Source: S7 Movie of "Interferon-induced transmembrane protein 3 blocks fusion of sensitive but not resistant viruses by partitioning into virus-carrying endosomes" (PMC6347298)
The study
The authors tag IFITM3, an interferon-induced membrane protein found mainly in late endosomes, with fluorescent proteins and follow single virus particles and endosomes in living human lung epithelial A549 cells.

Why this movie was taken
It follows one particle in a cell stably expressing IFITM3-imTFP1 (blue). The particle is an HIV-1 core carrying influenza A (WSN) HA and NA, labelled with mCherry-2xCL-YFP-Vpr: free mCherry (red) and core-associated YFP-Vpr (green), so a double-labelled particle looks yellow. If a fusion pore opens, mCherry escapes into the cytoplasm while YFP-Vpr stays with the core. Viruses were bound in the cold and entry was started with warm buffer. At least three Z planes, 1.5-2 µm apart, were taken every 6-8 s; the view is probably a maximum projection. Single panel; printed clock (h:min:s) from about 0 to 55 min 44 s. One stretch plays at 0.2x speed and the authors added a white arrow. Scale bar 2.2 µm.

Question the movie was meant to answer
How does the particle move relative to IFITM3-labelled endosomes, and does it release its content, and if so when and where?

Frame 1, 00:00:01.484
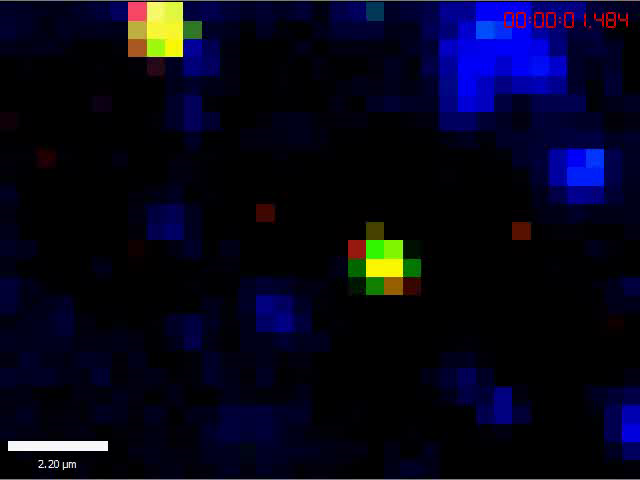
The system is an A549 lung cell taking up a pseudovirus: an HIV-1 core in an envelope bearing influenza HA and NA. HA binds sialic acid on the cell surface, and endocytosis then normally carries the particle into compartments that acidify as they mature. Low pH refolds HA, which pulls the viral and endosomal membranes together, first into hemifusion and then into a pore. IFITM3, which sits mainly in late endosomes, is known from other work to hinder that last step, probably by stiffening or otherwise altering the membrane. The experiment asks whether this particle meets IFITM3 endosomes, and whether it loses its free mCherry while keeping YFP-Vpr on the core, the sign of an open pore.

Entry has only just been released by warming. The central particle carries both mCherry and YFP-Vpr, so its content is still enclosed, and a second intact particle lies at the edge of the field. IFITM3-imTFP1 marks a large bright endosome or cluster, a compact bright one and several dim puncta, but the central particle sits in an IFITM3-poor area with no detectable overlap. It is probably still at the surface or newly internalised, though a projection cannot show its depth or whether it has been taken up.

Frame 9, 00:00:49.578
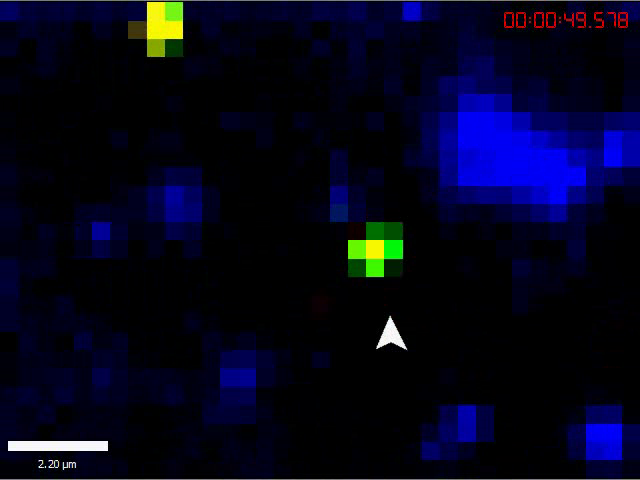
The IFITM3 endosomes are moving much more than the virus. The large IFITM3-imTFP1 structure shifts roughly 2 µm, while the compact bright one draws in beside it, and by now they form one elongated patch. Movement of this size within 48 s fits motor-driven transport along microtubules. The patch could be docked, clustered or fused endosomes, or simply overlapping in the projection.

The arrowed particle shifts only about 0.3 µm, so it shows no sign of directed transport. It is probably still held at the surface or in an early endocytic structure. A dim IFITM3 punctum now lies about 1.4 µm away without overlapping it, so there is still no sign of IFITM3 in its compartment.

mCherry looks weaker relative to YFP-Vpr but is still in the particle. The neighbouring particle's signal has also shrunk, so focus or noise could explain this, and it is not evidence of a fusion pore.

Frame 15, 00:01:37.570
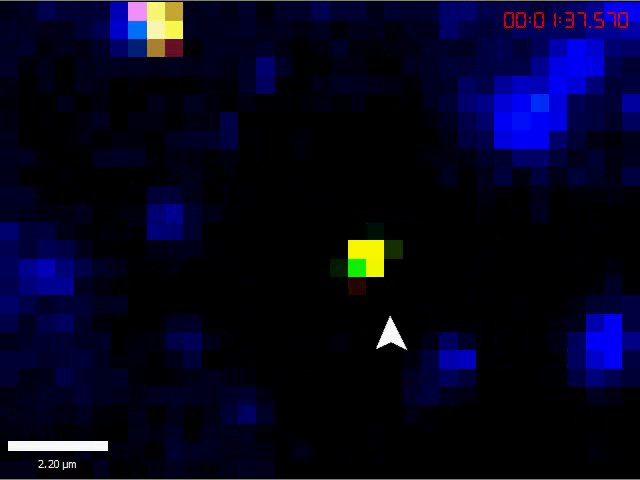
The arrowed virus is still intact and nearly stationary. mCherry is again strong alongside YFP-Vpr, which confirms that its earlier dip was fluctuation and not the start of content loss. The particle shifts by less than 0.4 µm, so it is probably still tethered at the surface or in an early endocytic structure. The dim IFITM3 punctum that lay near it is no longer there, so that approach did not become a lasting contact.

The IFITM3 endosomes keep moving around it. The large patch rearranges from a broad mass into an elongated, angled one and retreats from the virus, as expected if several mobile endosomes are clustered. Below the virus, two IFITM3 endosomes advance about 1.5-2 µm, much of it in one roughly 12 s step, consistent with intermittent motor-driven runs. The still virus particles argue against stage drift.

IFITM3 signal now partly overlaps the neighbouring virus, which keeps both labels. This may be an endosome contacting it or merely passing above or below.

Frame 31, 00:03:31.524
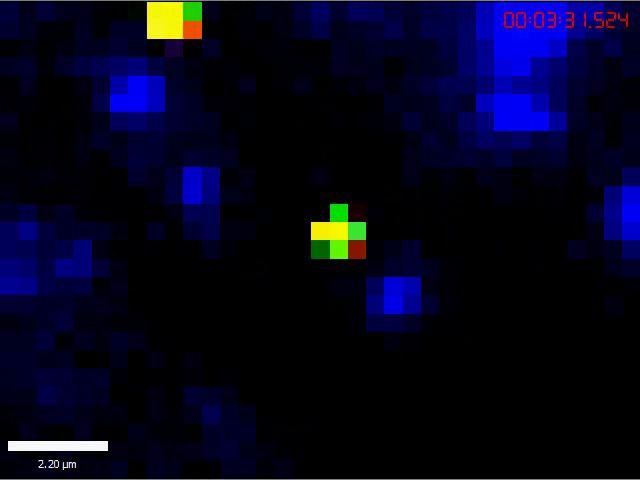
The virus is starting to drift, but very slowly. It creeps steadily about 0.7-0.8 µm away from its earlier site in 114 s, while the neighbouring particle barely moves, which argues against stage drift. That is far below the speed of a motor-driven run, so probably it is diffusing at the membrane or being nudged in an early, actin-confined endocytic structure; the movie cannot yet show whether it is internalised.

A nearby IFITM3 endosome shuttles: it approaches to roughly 2.2 µm, backs off to about 3.7 µm, then returns to about 1.8 µm, if this is one endosome throughout. Such reversals fit opposing dynein and kinesin activity. It does not overlap the virus, so there is still no evidence of IFITM3 in the virus's compartment.

mCherry fluctuates but persists with YFP-Vpr, giving no sign of a fusion pore. The neighbour's IFITM3 overlap is gone by 2:19, so it was a passing contact or projection. The large IFITM3 cluster keeps rearranging.

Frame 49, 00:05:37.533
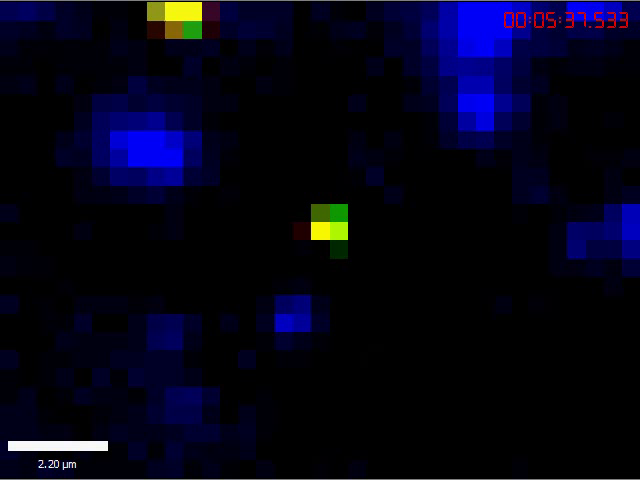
The IFITM3 endosomes keep moving and meeting one another, while the virus stays put. Two of them, initially about 2.5 µm apart on the neighbouring virus's side, converge by 4:43 into one elongated IFITM3-imTFP1 patch. Two peaks are visible again at 5:13, then a single compact peak by 5:37. Motor-driven approach followed by tethering probably explains this; late endosomes are known to dock, exchange content and sometimes fuse, but fusion cannot be told from overlap here.

The endosome that had been shuttling near the virus leaves its place by 4:13, when only a faint IFITM3 trace abuts the virus. A similar punctum then sits about 2-2.5 µm away on another side. It may be the same endosome having passed the virus, but identity is uncertain. Either way, no contact lasts.

The virus's slow drift has largely stopped, with a net shift of about 0.2 µm, favouring confinement over the start of transport. mCherry is strong at 4:43 and still present with YFP-Vpr now, so no pore has opened.

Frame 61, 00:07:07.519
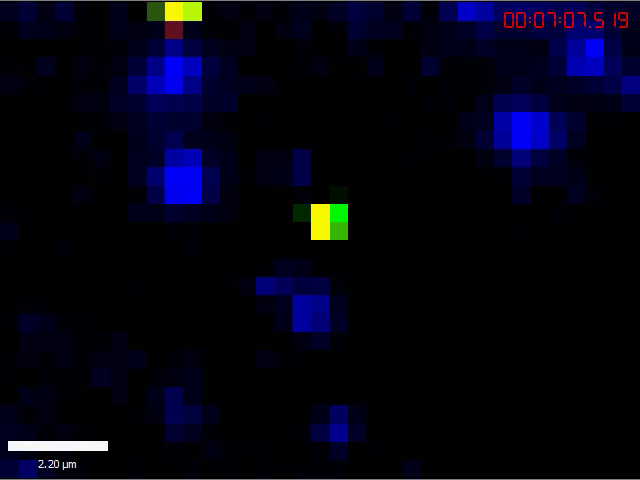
The IFITM3 endosome contact seen near the neighbouring virus is being undone. The compact IFITM3-imTFP1 patch elongates by 6:25, shows two peaks by 6:49, and these now lie about 2.3 µm apart, one close against the neighbouring virus. Reversible docking or overlap in depth explains this more simply than complete fusion, though fusion followed by fission is possible. Likewise, a compact endosome parts from the large cluster by 6:37, while most of that cluster leaves the field.

The arrowed virus barely moves, but IFITM3 endosomes come and go around it. One retreats to nearly 4 µm, returns to about 1.6 µm by 6:37, then backs off slightly, probably through alternating motor activity. A dim punctum, possibly arriving from the large cluster's side, lingers about 1-1.3 µm away from 6:25. Neither overlaps the virus, so proximity has not become detectable entry into an IFITM3 compartment. mCherry persists with YFP-Vpr, giving no evidence of a fusion pore.

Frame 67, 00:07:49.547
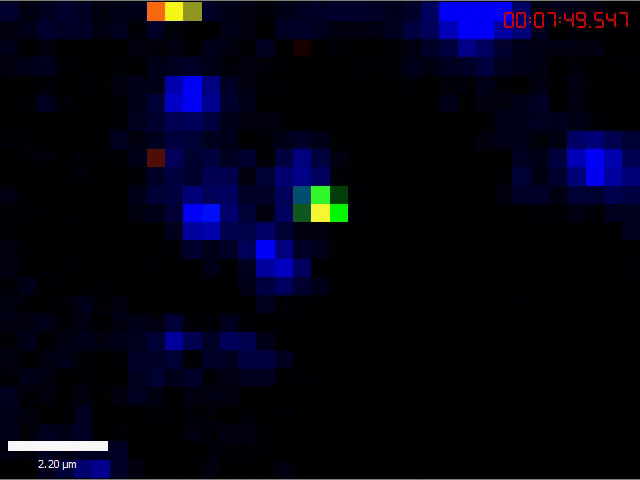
IFITM3 signal has reached the edge of the arrowed virus for the first time in these observations, but only partly. The dim punctum that had lingered about 1.3 µm away fades at 7:37. By 7:49 a brighter, larger IFITM3-imTFP1 structure lies there, about 0.9 µm away centre to centre, its rim overlapping YFP-Vpr. It could be an endosome docking with the virus's compartment, one rising into a sampled plane, or one passing at another depth. A single time point cannot establish contact or entry into that compartment.

A second IFITM3 endosome travels about 1.4 µm, ending roughly 1.5 µm from the virus, while one on the opposite side moves about 1.7 µm farther away. These divergent paths fit independent motor-driven transport. The virus shifts only about 0.4 µm.

mCherry is now concentrated in a smaller part of the virus, but similar dips have recovered before and both labels remain, so a fusion pore is not indicated.

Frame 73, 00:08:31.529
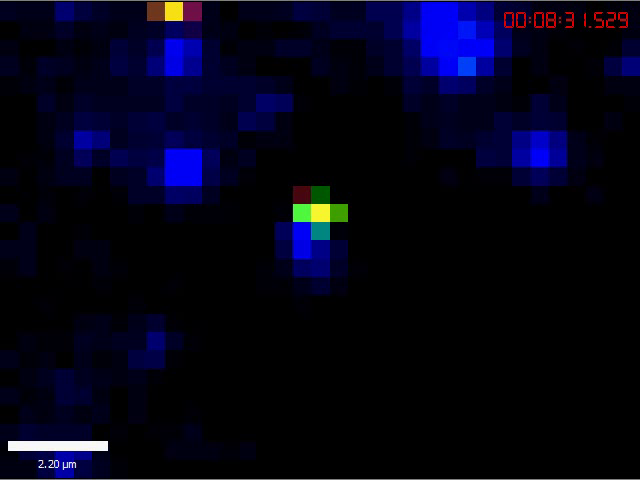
An IFITM3 endosome is now probing the arrowed virus, but the contact is not yet stable. The endosome that had come within about 1.5 µm closes to roughly 1 µm by 8:01, with its rim overlapping YFP-Vpr, backs off to about 1.4 µm by 8:19, and is now about 0.75 µm away with its edge overlapping the virus again. The virus itself shifts less than 0.4 µm, so the endosome makes the approach, probably by alternating motor activity. It could be docking with the virus's compartment or passing at another depth; the centres remain separate, so the virus is not shown to be inside it. The different IFITM3 structure that touched the virus at 7:49 had faded by 8:01, so that contact did not last.

mCherry recovers strongly by 8:19 and persists with YFP-Vpr, giving no evidence of a pore. The neighbouring virus swings from YFP-rich to mCherry-rich in 12 s, so single-frame ratios are unreliable.

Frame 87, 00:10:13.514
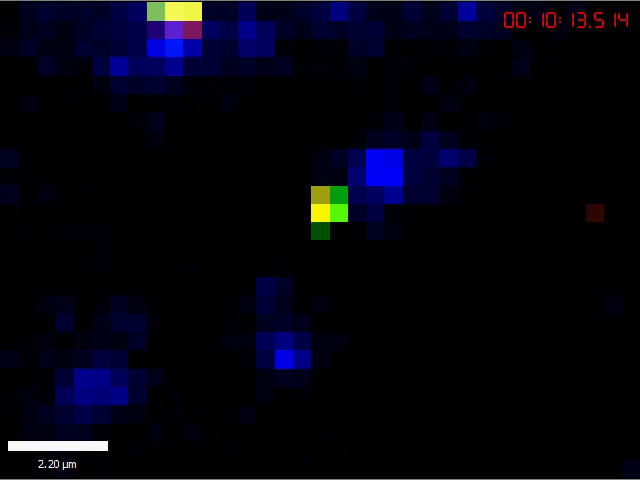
The IFITM3 endosome that was probing the arrowed virus has let go, so that contact too was transient. By 8:49 it is about 2.4 µm away, and it keeps withdrawing to roughly 3.4 µm, while the virus stays within about 0.4 µm of its site. Had the virus been firmly docked to this endosome, or inside it, the virus would be expected to travel with it.

An IFITM3 endosome now approaches from the opposite side. One lies about 5 µm away until 9:01, one about 3 µm away at 9:31, a dimmer one at a similar distance at 10:01, and a bright one about 1.5 µm away now, its faint edge abutting the virus. A single endosome making intermittent motor-driven runs would explain this, but the gaps and brightness changes leave identity uncertain.

The endosome near the neighbouring virus appears to move up to it by 9:31, and IFITM3 now overlaps that virus's edge. Both viruses retain mCherry with YFP-Vpr, so neither shows a fusion pore.

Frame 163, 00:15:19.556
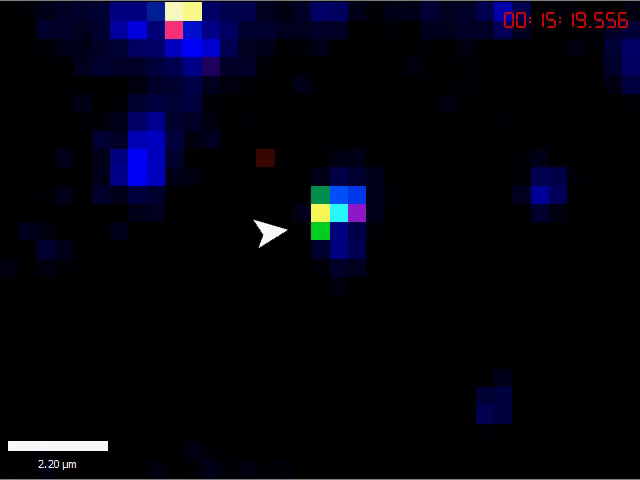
One IFITM3 endosome is now circling the virus and repeatedly overlapping it, so the two compartments may be touching or docking. The earlier bright endosome stayed within about 1.5 µm of the virus until 10:43, then moved off by 10:55. Until 14:31 the IFITM3 endosomes nearby were about 1.5-3 µm away.

The new one closes from almost 2 µm at 14:25 to about 0.9 µm at 14:43, with its rim on the virus. It then stays within roughly 1.2 µm at every sample but keeps changing sides: below the virus at 14:55, above it at 15:01, overlapping YFP-Vpr clearly at 15:07, slightly off at 15:13, and now about 0.4 µm away with strong overlap. The virus itself moves less than 0.4 µm. This looks like a mobile endosome held near or repeatedly visiting a stationary virus compartment, through short motor-driven steps, loose tethering or both. Passage at another depth remains possible, and the virus is not being carried.

mCherry is patchy but still there, so no pore is indicated. The neighbouring virus also overlaps IFITM3 repeatedly and keeps both labels.

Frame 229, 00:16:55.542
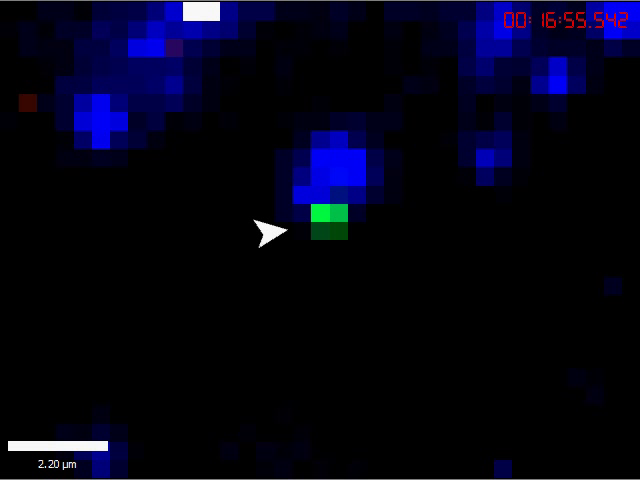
The arrowed virus has probably opened a fusion pore and released its content. mCherry is still strong at 15:43, gone by 15:49 and absent ever since, while YFP-Vpr stays. Earlier dips recovered; this loss persists for over a minute, and the neighbouring virus retains mCherry, arguing against bleaching or a failed exposure. Through a pore, free mCherry would dilute into the cytoplasm within seconds. Envelope rupture could look similar.

The circling IFITM3 endosome overlaps the virus strongly at 15:25, touches it at 15:31, then stands about 1.2 µm off at 15:37 and 1.4-1.5 µm off at 15:43 and 15:49. Release therefore happens while it is apart, yet only some 12-24 s after its last broad contact. By 15:55 and 16:01 an endosome, probably the same one, partly overlaps the virus again. The simplest reading is release from a separate, acidic compartment with little detectable IFITM3, although the projection cannot exclude exchange during the contacts.

From 16:07 IFITM3 gathers mainly on one side, about 1 µm away, growing into a larger patch and intermittently overlapping YFP-Vpr, but this follows release.

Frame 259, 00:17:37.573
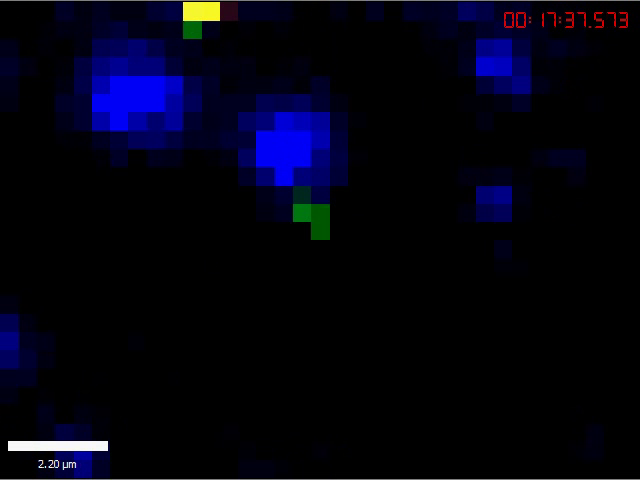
The released virus shows no sign of regaining its content: mCherry stays absent for another 42 s while YFP-Vpr persists, strengthening the case that a pore opened. The neighbouring virus keeps mCherry with YFP-Vpr, even after losing its IFITM3 overlap by 17:07.

The core stays within about 0.4 µm of the release site, so it is either still at its endosome or free but confined by crowded cytoplasm. YFP-Vpr falls to about half its usual level from 17:13. Part of this may be focus, noise or less imTFP1 bleed-through as IFITM3 backs off, but fluorescent Vpr is known to leave HIV-1 cores over minutes after fusion (PMC4625717), so shedding could be starting.

The IFITM3 endosomes beside it keep rearranging. They abut and slightly overlap YFP-Vpr at 17:01, resolve into two peaks about 1.6 µm apart at 17:25, one about 0.9 µm from the core, then form a single compact patch about 1.5-1.7 µm away. The core does not follow this withdrawal, so these endosomes are not firmly carrying it. Coming after release, this encounter does not identify the fusion compartment.

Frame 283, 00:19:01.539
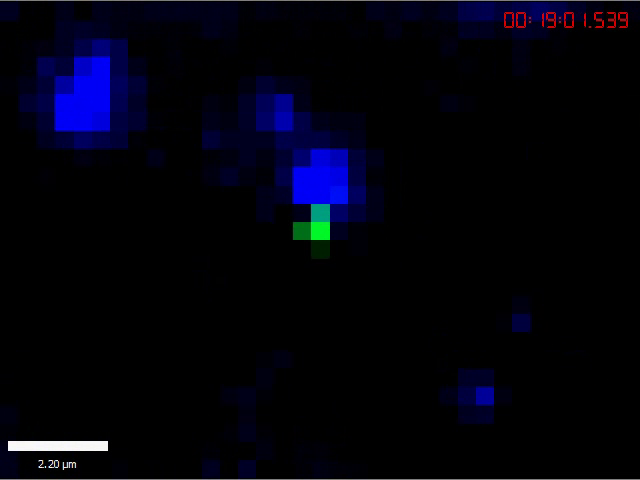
The released core keeps part of its YFP-Vpr and stays within about 0.4 µm of the release site, while mCherry remains absent for another 84 s. YFP-Vpr brightens again from 17:43 but reaches only about 50-65% of its pre-release level at most samples. Some of the earlier dip was therefore focus or noise, but the incomplete recovery also fits Vpr starting to leave the core.

The IFITM3 endosome or cluster beside it moves around the core without carrying it. Its edge overlaps YFP-Vpr at 17:49, it backs off to about 1.9 µm by 17:55, swings to the core's flank by 18:31, and now abuts it again with centres about 1 µm apart. This fits short motor-driven movements or loose tethering near a confined core, though depth overlap could mimic contact. Again, this says nothing about where the pore opened.

Another IFITM3 structure briefly resolves into two peaks about 1.9 µm apart at 17:49, then rejoins, as expected of reversible docking or a retracting extension. The neighbouring virus keeps both labels until 18:19, then disappears entirely by 18:31, probably leaving the field or sampled planes rather than fusing.

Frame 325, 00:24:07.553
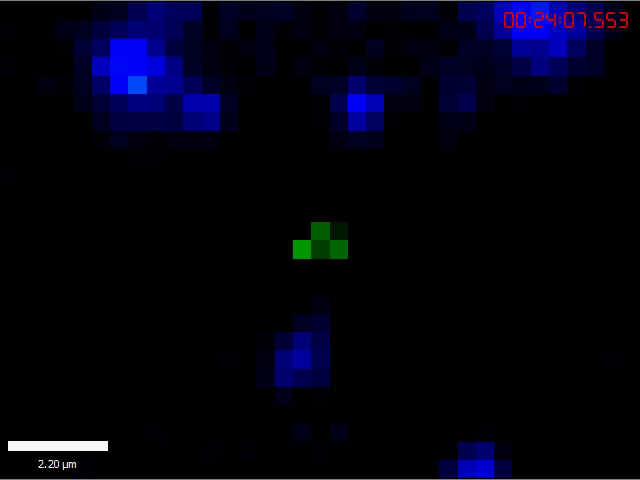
The released core remains confined and is losing YFP-Vpr, while mCherry stays absent. By about 22-24 min YFP-Vpr is roughly a third to two fifths of the steady level it held before release. Because it barely changed between 6 and 14 min, steady bleaching explains this fall poorly. Gradual shedding of fluorescent Vpr after fusion is well documented (PMC4625717) and is the likelier cause, with focus and display limits making the fraction approximate.

IFITM3 endosomes come and go beside the core, so they are probably not carrying it. The large one lies close by at 19:43. At 20:31 a bright structure partly overlaps YFP-Vpr, and dimmer IFITM3 signal lingers on or beside the core until 21:13, making this a contact of up to about a minute. By 21:43 the nearest bright endosome is about 1.7 µm away, another comes to about 1.3 µm at 23:49, and now the closest is about 2.5 µm off.

A separate mCherry spot overlaps IFITM3 at the field edge from 19:31 to 20:13 and again near 23:00, with no clear YFP-Vpr. It may be another particle lacking detectable Vpr, and is not evidence about this virus's release.

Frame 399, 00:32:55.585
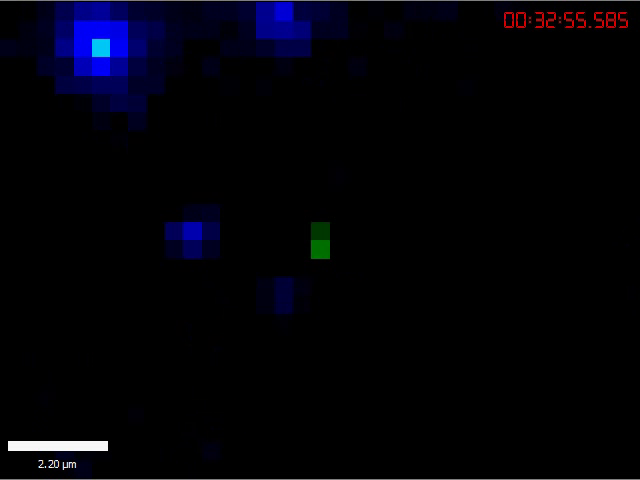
A bright IFITM3 endosome sweeps past the released core without taking it along. It comes from about 3 µm away at 28:25 to 2.2 µm at 28:55, 1.5 µm at 29:07 and 1.2 µm at 29:19, where its rim touches YFP-Vpr. At 29:37 the nearest bright endosome, probably the same one, is 3.3 µm away on another side. Approach and departure within about a minute fit a motor-driven pass. At other times the nearest structures are mostly 2-4 µm away, with dim ones occasionally about 1.3 µm off, as now. The core is not stably associated with a detectably IFITM3-positive compartment, though it could still be on an IFITM3-poor endosome or caught in crowded cytoplasm.

The core wanders within about 0.9 µm of the release site, and mCherry does not return. YFP-Vpr fluctuates but declines further, to about a fifth of its pre-release level after 30 min. Continued Vpr shedding probably contributes, along with some bleaching; neither shows that the capsid has come apart.

The large IFITM3 cluster stays nearby. At 28:25 a strong mCherry spot without clear YFP-Vpr overlaps IFITM3 at the field edge, perhaps a separate particle.

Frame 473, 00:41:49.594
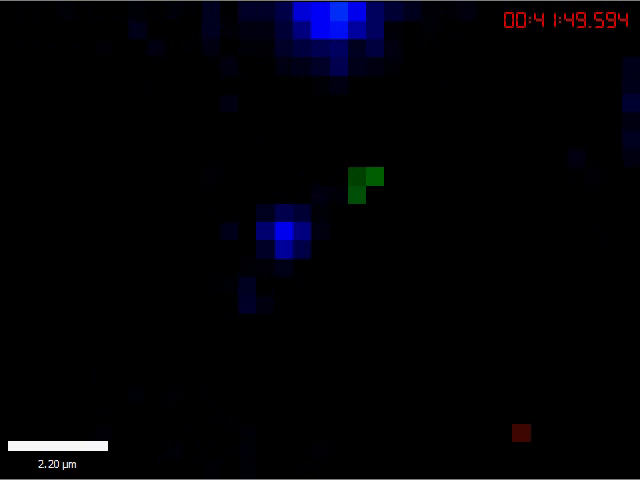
A separate particle is riding inside a moving IFITM3 endosome, the opposite of what the released virus did. It is seen with a bright IFITM3 structure from 33:25 to 34:55, leaves view apart from brief signals at the field edge, and reappears in one from 38:01 to 41:19. Throughout that second run, more than three minutes, mCherry and IFITM3 stay within about 0.1-0.9 µm of each other while travelling together, including steps of 3-5 µm in 12-18 s, about 0.2-0.3 µm/s. That speed, with reversals, fits microtubule transport. mCherry is kept, and YFP-Vpr also appears present, although imTFP1 may bleed into it. This is probably an intact virus held in an IFITM3 endosome, in line with IFITM3's known block to pore formation (PMC3974867); identity across the gap is uncertain.

The released core creeps about 1.7 µm in nine minutes, far too slowly for sustained motor transport. A small IFITM3 endosome 1.2-2 µm away moves partly the same way, so shifting cytoplasm, cell or stage drift may contribute. It does not overlap YFP-Vpr, which is now weak and at times undetectable, and mCherry stays absent.

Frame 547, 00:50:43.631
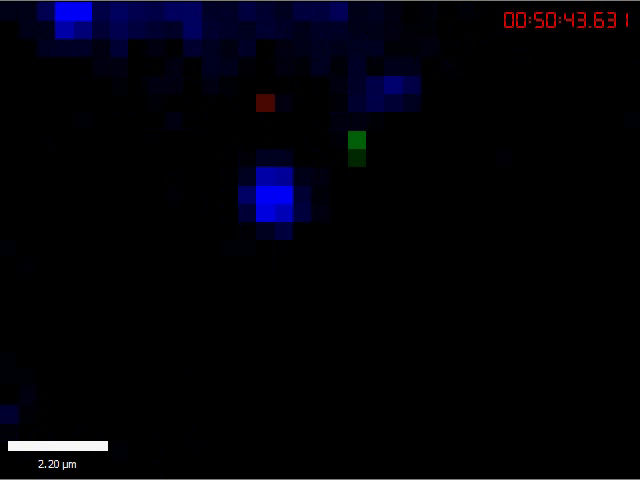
The released core is loosely confined again: it creeps another 0.5 µm or so by 43:19, then mostly stays within about 0.4 µm while mCherry remains absent from it.

IFITM3 endosomes again touch the core without taking it along. At 43:19 one partly overlaps YFP-Vpr, their centres about 0.8 µm apart. A large IFITM3 structure then reaches the other side by 44:31 and merges in view with the compact endosome there. The rim of this patch overlaps YFP-Vpr at 44:55 and 45:13, before the structure separates by 45:43 and leaves. Docking or overlap in depth explains this better than fusion, since the compact endosome reappears much as before and the core does not follow.

The compact endosome, probably the one seen near the core before, stays about 1.5-2.2 µm away. Both moved the same way before settling, which supports a shared shift of cytoplasm, cell or stage over transport of the core.

YFP-Vpr flickers around a low level, about a fifth of that before release, without a clear further fall. A remnant of Vpr may be held more firmly after the rest has left.

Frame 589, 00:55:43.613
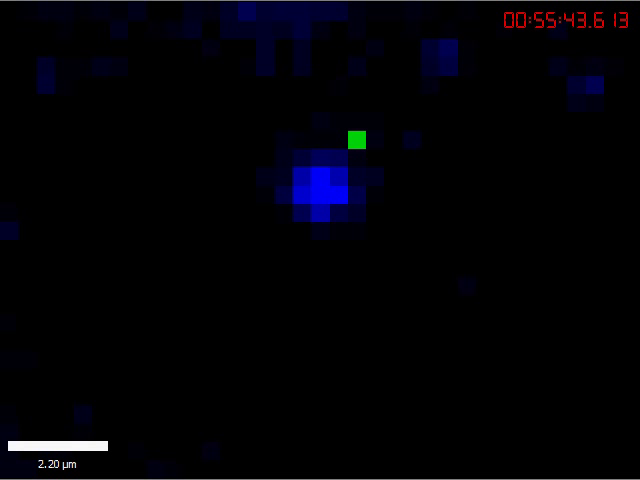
The released core still carries some YFP-Vpr and no mCherry about 40 minutes after content loss, and stays within about 0.4 µm of its position. YFP-Vpr is undetectable at 51:43 and 51:55 but bright again by 53:19 with no IFITM3 overlap, so these short gaps are focus or noise. Its typical level is nevertheless only about a fifth of that before release. Most Vpr has therefore probably left the core, with some bleaching; in other HIV-1 pseudoviruses rare cores kept a remnant for over half an hour (PMC4625717).

A small IFITM3 punctum overlaps the core at 50:55 and is gone from it by 51:13. The compact IFITM3 endosome hovers about 1.7-2.5 µm away until 55:01, then steps to about 1.2-1.4 µm by 55:31, its faint rim nearly touching the core, which does not follow. Short steps or confined diffusion would explain this.

Overall, one IFITM3 endosome visited this virus repeatedly from 14:43 but did not carry it, and release between 15:43 and 15:49 came while the two were apart, probably from an IFITM3-poor acidic compartment. One particle cannot show whether avoiding IFITM3 caused that success, and IFITM3 below detection remains possible.

